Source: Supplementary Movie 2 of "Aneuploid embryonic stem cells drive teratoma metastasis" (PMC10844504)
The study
The authors compare normal diploid mouse embryonic stem cells with isogenic lines carrying one or two extra chromosomes (trisomies). They inject the cells under the skin of immunodeficient mice, where they form teratomas, and follow whether the tumours spread.

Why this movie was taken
It belongs to a check of chromosomal instability in the injected cell lines, in which mitotic timing and chromosome segregation were scored by time-lapse imaging. The cells are Ts6, a line with an extra chromosome 6, grown on Matrigel-coated glass. Histone H2B-mCherry (red) labels chromatin; nothing else is labelled. Single panel of fluorescence live imaging. The methods give one image every 2 min for Ts6, over recordings of 20–24 h; this file has 31 frames, so it is probably a short excerpt. No clock is printed, and it is unsure whether every frame was kept. Scale bar 5 µm.

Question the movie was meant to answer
How does the chromatin of a Ts6 cell behave during division, and is it shared out normally?

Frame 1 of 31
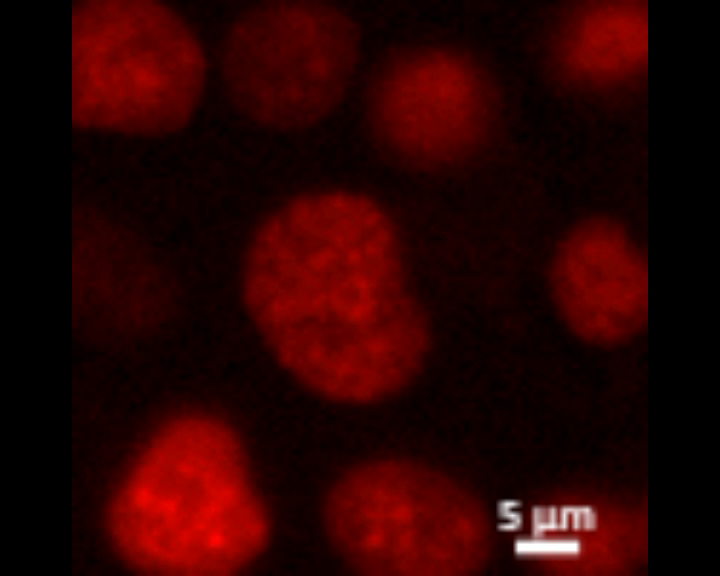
These mouse embryonic stem cells carry a third copy of chromosome 6, so each should pass 41 chromosomes, rather than 40, through every division. H2B-mCherry is built into nucleosomes and so reports where the DNA is and how tightly it is packed; spindle, kinetochores, nuclear envelope and cell borders are unseen and must be inferred. Normally the chromosomes condense, the envelope breaks down, microtubules capture the kinetochores and align them on a plate, and the spindle checkpoint delays anaphase until all are attached. Sister chromatids then part into two equal sets. The movie tests whether the extra chromosome disturbs this, through delay, unaligned chromosomes, lagging chromatids, bridges or micronuclei.

For now the central cell is in interphase or just about to leave it. Its nucleus is intact and smooth-edged, about 17–18 µm long with a shallow dent on one side, and its chromatin is finely mottled with no separate chromosomes. The darker patches are probably nucleoli, and the brighter clumps beside them probably heterochromatin. Its large size and grainy texture would suit G2 or very early prophase, but one optical plane cannot settle that. The neighbours also look like interphase nuclei; their differing brightness probably reflects reporter level and focal depth. No micronucleus is evident beside the central nucleus.

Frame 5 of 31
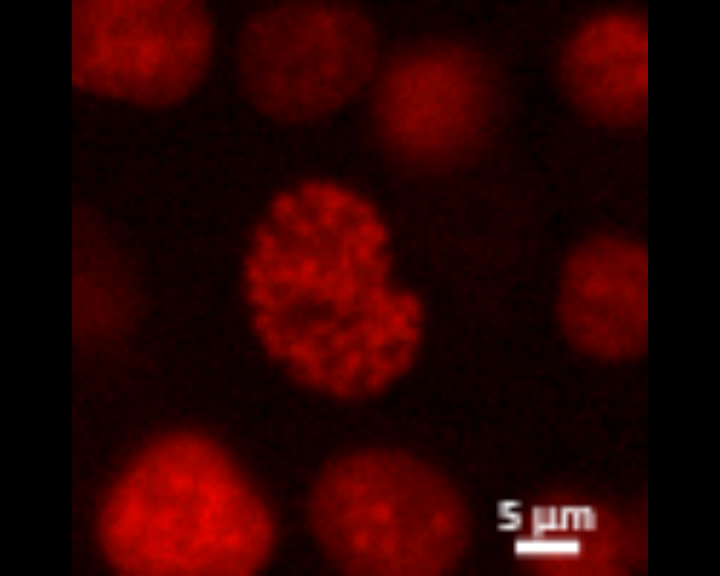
The central cell has entered prophase: its chromatin is condensing into separate threads while still held inside the nucleus. The fine mottling coarsened gradually and was clearly granular by frame 4; now short, bright H2B-mCherry strands alternate with dark gaps, and many line the nuclear rim, making it beaded. Neighbouring nuclei keep their interphase texture, so this is not simply a shift of focus. It supports the earlier suspicion of G2 or very early prophase.

In other mammalian cells, rising cyclin B–CDK1 activity drives this step, with condensin II looping the chromatin and topoisomerase II untangling sisters. The nucleus keeps its size and outline, so the envelope is probably still intact. Its dent has sharpened into a notch, perhaps where a centrosome and dynein-pulled microtubules press on the envelope, though neither is labelled. A dark patch remains, possibly a nucleolus not yet dispersed. If every frame was kept, this took about 8 min. Segregation cannot be judged yet.

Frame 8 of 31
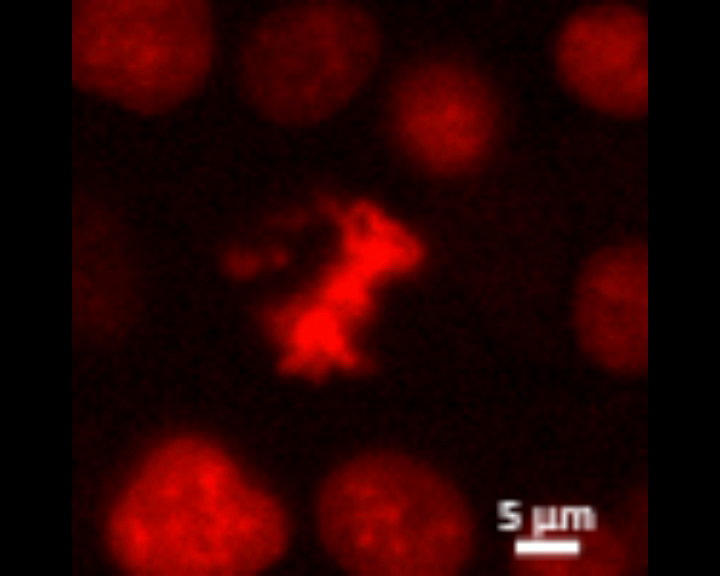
The central cell has broken down its nuclear envelope and is in prometaphase, gathering its chromosomes toward a plate. Breakdown probably came just after the last note: the notch opened into a clear bay, leaving condensed chromosomes in a horseshoe around it. That supports a centrosome at the notch, with microtubules invading there. Other mammalian cells also form such a chromosome ring around the young spindle, which speeds kinetochore capture. The chromosomes then massed at the two ends of the horseshoe before joining into a compact, ragged bar about 15 µm long, all within about 6 min if no frames were dropped.

Several chromosomes remain unaligned, the farthest about 8 µm from the bar, on the side opposite the former notch. They probably lie near the other pole, perhaps awaiting the kinetochore motor CENP-E, the main driver of such congression in human cells (PMC9101661), and stable attachments. Their faintness may partly reflect focus. Stragglers are normal this early, so they are not yet a trisomy defect; their unattached kinetochores should keep the checkpoint active.

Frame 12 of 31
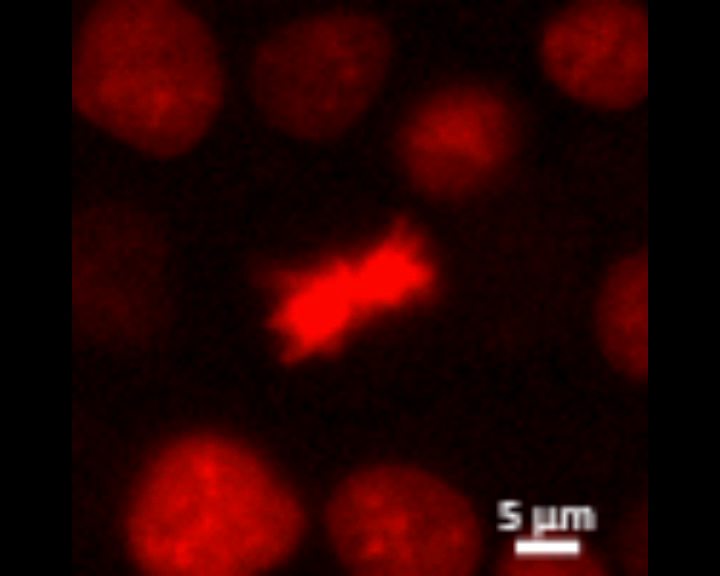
The cell has brought nearly all its stragglers onto the plate and is in late prometaphase or early metaphase, about 8 min later if every frame was kept. The outlying chromosomes first closed in as a faint arc, then a single thread stood out poleward from one half of the plate, shortened, and left only a faint stub. Mouse chromosomes carry their centromere at one end, so the thread was probably a trailing arm whose kinetochore had already been carried inward. This supports reading the stragglers as ordinary late congression, though one could still lie out of focus.

The plate also turned by about 30°, probably because cortical dynein pulling on astral microtubules rotated the whole spindle. A waist that appeared midway along it is not anaphase, since sisters would part across the plate, not along its length; it may reflect a ring of chromosomes around central spindle microtubules. The ragged edges are probably free arms. Segregation has not begun.

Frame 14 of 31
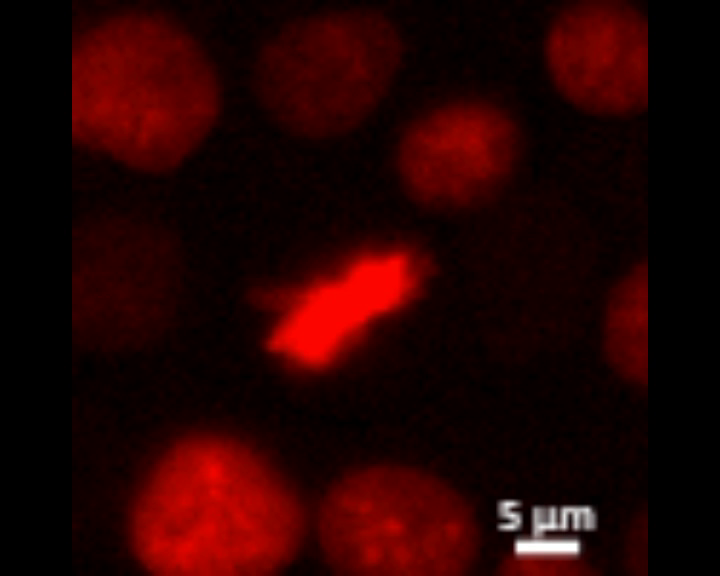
The cell has tightened its chromosomes into a more even metaphase plate, about 13 µm long, in roughly 4 min if no frames were dropped. The mid-plate waist has filled in, as expected if a chromosome ring around central spindle microtubules closed, though rolling of the plate through the focal plane could look similar. Arms still bristling from one half two frames ago have drawn in, passing through a briefly bent plate. In other mammalian cells, chromokinesins push arms away from the poles while balanced kinetochore pulling centres each chromosome, and both are probably acting here.

One faint projection still reaches about 3 µm from the opposite half, on the side where the stragglers lay. It has travelled with the plate, so it is probably a trailing arm, or a chromosome not fully aligned and partly out of focus. If its kinetochore lacks proper attachment, it would keep the checkpoint active. The sisters have not visibly separated, so equal sharing remains untested.

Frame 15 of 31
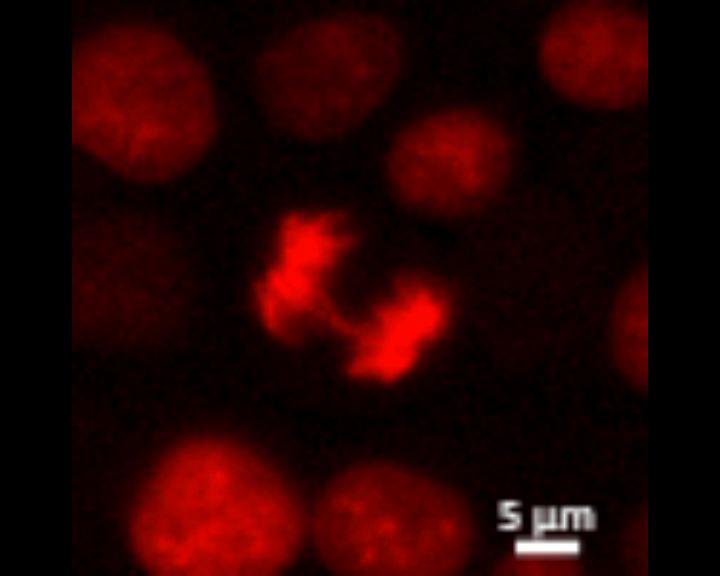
The cell has entered anaphase: its sisters have parted into two sets with centres about 10 µm apart, within about 2 min if no frame was dropped. The checkpoint was presumably satisfied, letting APC/C–Cdc20 release separase to cut cohesin. So the faint projection beside the plate did not hold anaphase back for long. Breakdown to anaphase took roughly 18 min, with no obvious arrest, though diploid controls are needed to judge delay.

Both sets bristle towards the midzone, as expected when kinetochores lead and arms trail. But a thin, continuous H2B-mCherry thread spans the gap and joins both sets, so the split is not clean. It may be a chromatin bridge of tangled or incompletely replicated sisters, a stretched merotelic chromatid, which the checkpoint can miss, or just long overlapping arms. Arms should retract soon; a bridge would persist. Neither a link to the earlier projection nor chromosome 6 identity can be shown.

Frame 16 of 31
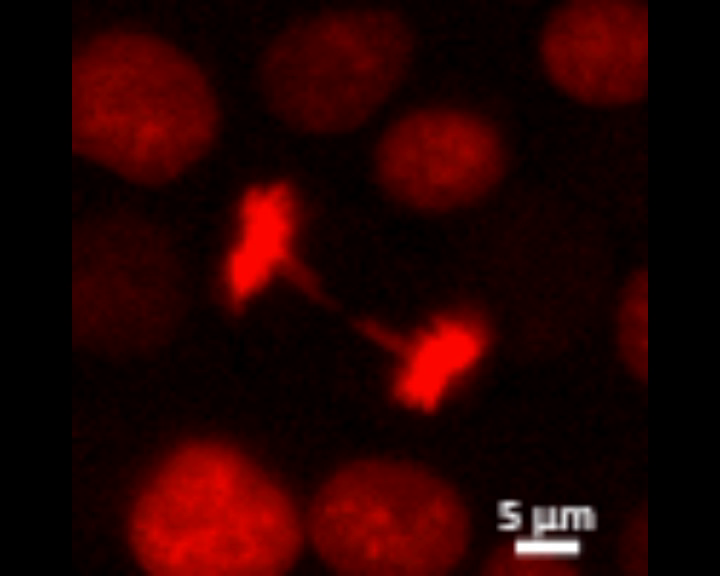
The cell is driving its two chromosome sets apart into late anaphase, but one pair of trailing strands still points across the midzone. The set centres have moved from about 10 to 17–18 µm apart, roughly 4 µm per minute if no frame was dropped. Kinetochore-fibre shortening and spindle elongation probably both contribute, the latter through midzone sliding and cortical dynein pulling. Most arms have drawn in, leaving each set a narrower, more compact bar.

The thread has lengthened with the spindle into two aligned, tapering strands about 5–6 µm long, meeting at a gap of about 0.5 µm where H2B-mCherry falls to background. This weakens the idea of ordinary overlapping arms; in the study's Ts11 cell, labelled a normal division, the midzone is already clear with the sets 15 µm apart. Sister chromatids held together near their ends by tangled or unreplicated DNA fit better, and the study's legend calls this error a chromosome bridge. The strands may just have come apart, or an ultrathin, histone-poor link may remain: in vitro, the translocase PICH strips nucleosomes from stretched chromatin (PMC9700735). A merotelic chromatid looks less likely, since no bright mass lags in the middle. The bulk of the chromatin has split into similar-looking sets, though chromosomes cannot be counted.

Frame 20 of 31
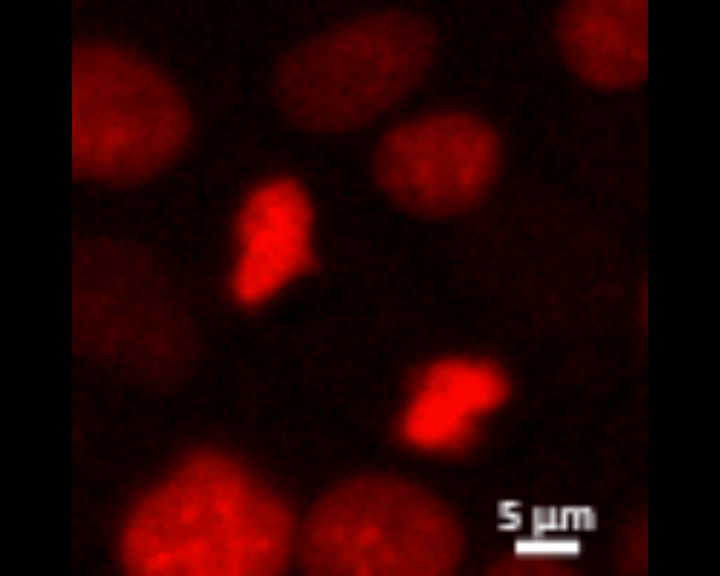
The cell has cleared its midzone and moved into telophase, with the daughter set that lies farther from the bright neighbouring nuclei beginning to decondense. The trailing strands shortened to stubs of about 3 µm within one frame, and only a small nub remains on that set. Recoil into both sets suggests the last link between sisters was released, perhaps by topoisomerase II, condensin-driven arm shortening or mechanical breakage. This argues against a persistent thick bridge, though a histone-poor ultrafine thread or one out of focus would be missed.

Pole separation rose quickly to about 20 µm, then levelled off, so spindle elongation has probably ended. The sets have become smoother and rounder, and the decondensing one is wider, dimmer and mottled, as expected when CDK1 substrates are dephosphorylated and an envelope re-forms. Its sister is still compact and indented on the pole-facing side, perhaps around the centrosome. No separate chromatin fragment is visible so far; cytokinesis is unlabelled.

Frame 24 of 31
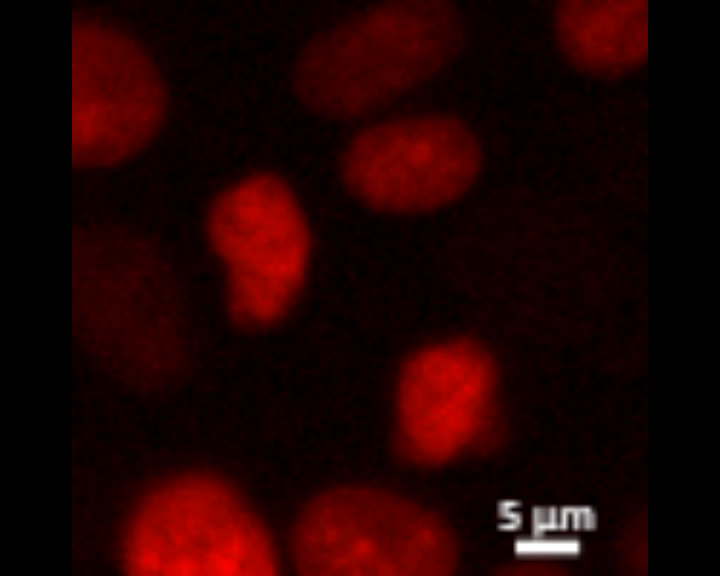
Both daughters are now rebuilding interphase nuclei: their chromatin is loosening and the nuclei swelling. The daughter that began first has grown from roughly 10.5 × 6 to 11.5 × 7.5 µm, and its sister followed a frame or two later. H2B-mCherry dims in both while the neighbours stay about as bright, and the total signal of each daughter stays nearly constant, so the same chromatin is probably spreading through a larger volume. In other cells such swelling needs a sealed envelope that imports proteins through new pores.

The nub left by the trailing strand was absorbed into its nucleus within about 2–4 min if no frames were dropped, and the midzone stays clear, further weakening a persistent bridge. The first daughter showed its own pole-facing notch, now shallower, as its sister did; both probably mark where chromatin wraps around a centrosome. The sister keeps a dim shoulder on that side, probably an out-of-focus lobe, though an overlapping micronucleus cannot be excluded. The nuclei stay about 20 µm apart, so the spindle is no longer elongating.

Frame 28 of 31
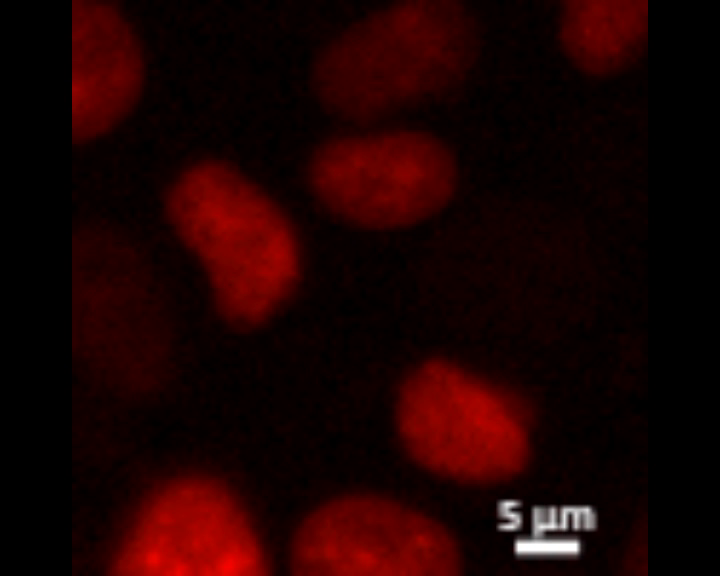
The two daughters are now moving apart while their nuclei continue into early G1. Their centres go from about 20 to 24 µm apart over the interval, about 8 min if no frames were dropped. Spindle elongation had already levelled off, so this second separation probably reflects the daughters re-spreading on Matrigel and crawling in opposite directions, as many adherent cells do after division; cytokinesis itself remains unseen.

H2B-mCherry has become dimmer in both nuclei as they enlarge, consistent with further decondensation, although its fine mottling has not changed much. The first daughter reaches about 13 µm long, its notch opening into a broad concavity, while its sister, still catching up, lengthens from about 10 to 11–12 µm. The sister's dim shoulder travelled with the nucleus and has mostly merged with it, leaving a faint fringe. This favours an out-of-focus lobe, though a closely overlapping micronucleus is still possible. No thread joins the separating nuclei, and no detached fragment is visible, which again argues against a persistent thick bridge.

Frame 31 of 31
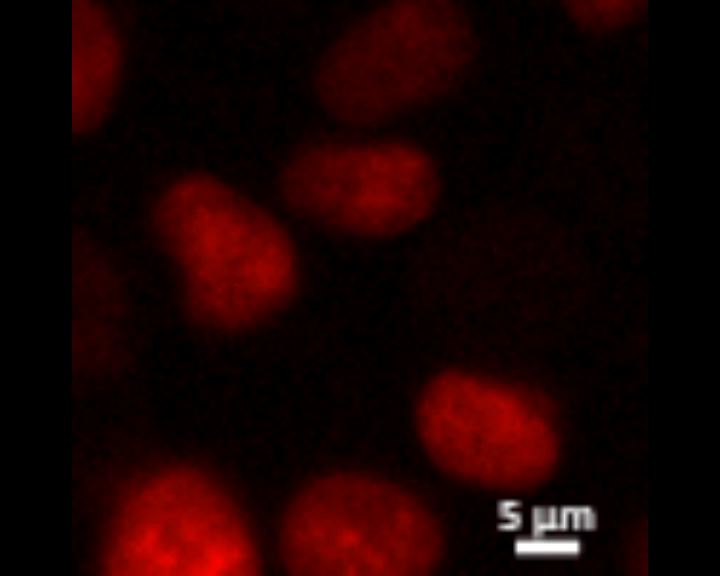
The two daughters are settling into early G1 as separate, similar-sized nuclei, with most of the reshaping now done. Their centres move from about 24 to 26 µm apart, with the sister covering most of that distance. Some neighbouring nuclei also shift by 1–2 µm, so general rearrangement of the colony probably adds to the daughters' own crawling.

The first daughter broadens as its concavity partly fills, while the sister keeps its length of 11–12 µm. Inside the sister, small dark patches now interrupt the H2B-mCherry; these may be nucleoli re-forming. Its faint fringe stays attached as the nucleus moves, so an out-of-focus lobe remains likelier than a micronucleus.

This Ts6 cell therefore shared its chromatin in two apparently similar masses about 32 min after anaphase, if every frame was kept. Their total H2B-mCherry has matched to within about 5–8% since telophase, too coarse to reveal one chromosome gained or lost. The only clear irregularity was a brief anaphase strand that resolved. Chromosomes cannot be counted, and one division cannot give an instability rate.

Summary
This Ts6 mouse embryonic stem cell packed its chromatin for transport, divided it between two poles and unpacked it into two nuclei. Times assume every frame was kept at 2 min.

At 0 min its H2B-mCherry was finely mottled, as in late interphase. By 8 min chromatin had condensed into threads inside the nucleus, and the envelope probably broke down at about 10 min. Chromosomes formed a horseshoe, then a ragged bar by 14 min with stragglers on one side. Unseen microtubules and motors presumably gathered these in, turning the plate by about 30°, and the plate was even by 26 min. Anaphase had begun by 28 min, presumably after the checkpoint was satisfied and cohesin cut. A thin thread crossed the midzone, parted into two strands at 30 min and retracted. The sets were about 20 µm apart and decondensing by 38 min. From then to 60 min both nuclei swelled and, later, moved to about 26 µm apart.

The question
The movie answers partly. The chromatin condensed, aligned and split into two similar-looking masses, with no obvious mitotic arrest: breakdown to anaphase took about 18 min. Frames 5–14 show condensation and alignment, 15–16 the split, and 20–31 two separate nuclei with no detached fragment. The early stragglers mostly joined the plate. One irregularity is clear: the strand across the midzone in frames 15–16, gone by frame 17 except for stubs. The study's legend classes this division as an error, a chromosome bridge; here the bridge is brief and leaves no visible fragment. Bulk sharing looks even, since the daughters' total H2B-mCherry matches to within about 5–8%. That is too coarse to reveal loss or gain of one chromosome, and a small micronucleus beside one daughter is not fully excluded. One cell, shown as an example of an error, cannot tell what trisomy 6 does; the authors report comparable instability in the diploid and aneuploid lines.

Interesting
1. The anaphase thread was continuous, then split into two aligned strands that recoiled, whereas the study's normal Ts11 division had a clear midzone at similar separation. Sister DNA may have stayed tangled or unreplicated near the chromosome ends, then been released. I am fairly confident of a late-resolving link, less of its cause. Imaging PICH, RPA and a centromere marker in Ts6 and diploid cells, with chromosome 6 paint after fixation, would test its nature and whether it is commoner in Ts6.

2. The prophase notch opened into the bay around which chromosomes gathered, and both daughter nuclei later had pole-facing dents. Centrosomes may shape the nucleus on entry and exit. I am fairly sure of the shapes, less of the cause. Labelled centrosomes and microtubules, with dynein inhibition, would test this.

3. One daughter decondensed and swelled a frame or two before its sister. The daughters may differ in envelope sealing or nuclear import, but focal depth could mimic this, so confidence is low. Z-stacks with a lamin marker and an import reporter across many sister pairs would tell.

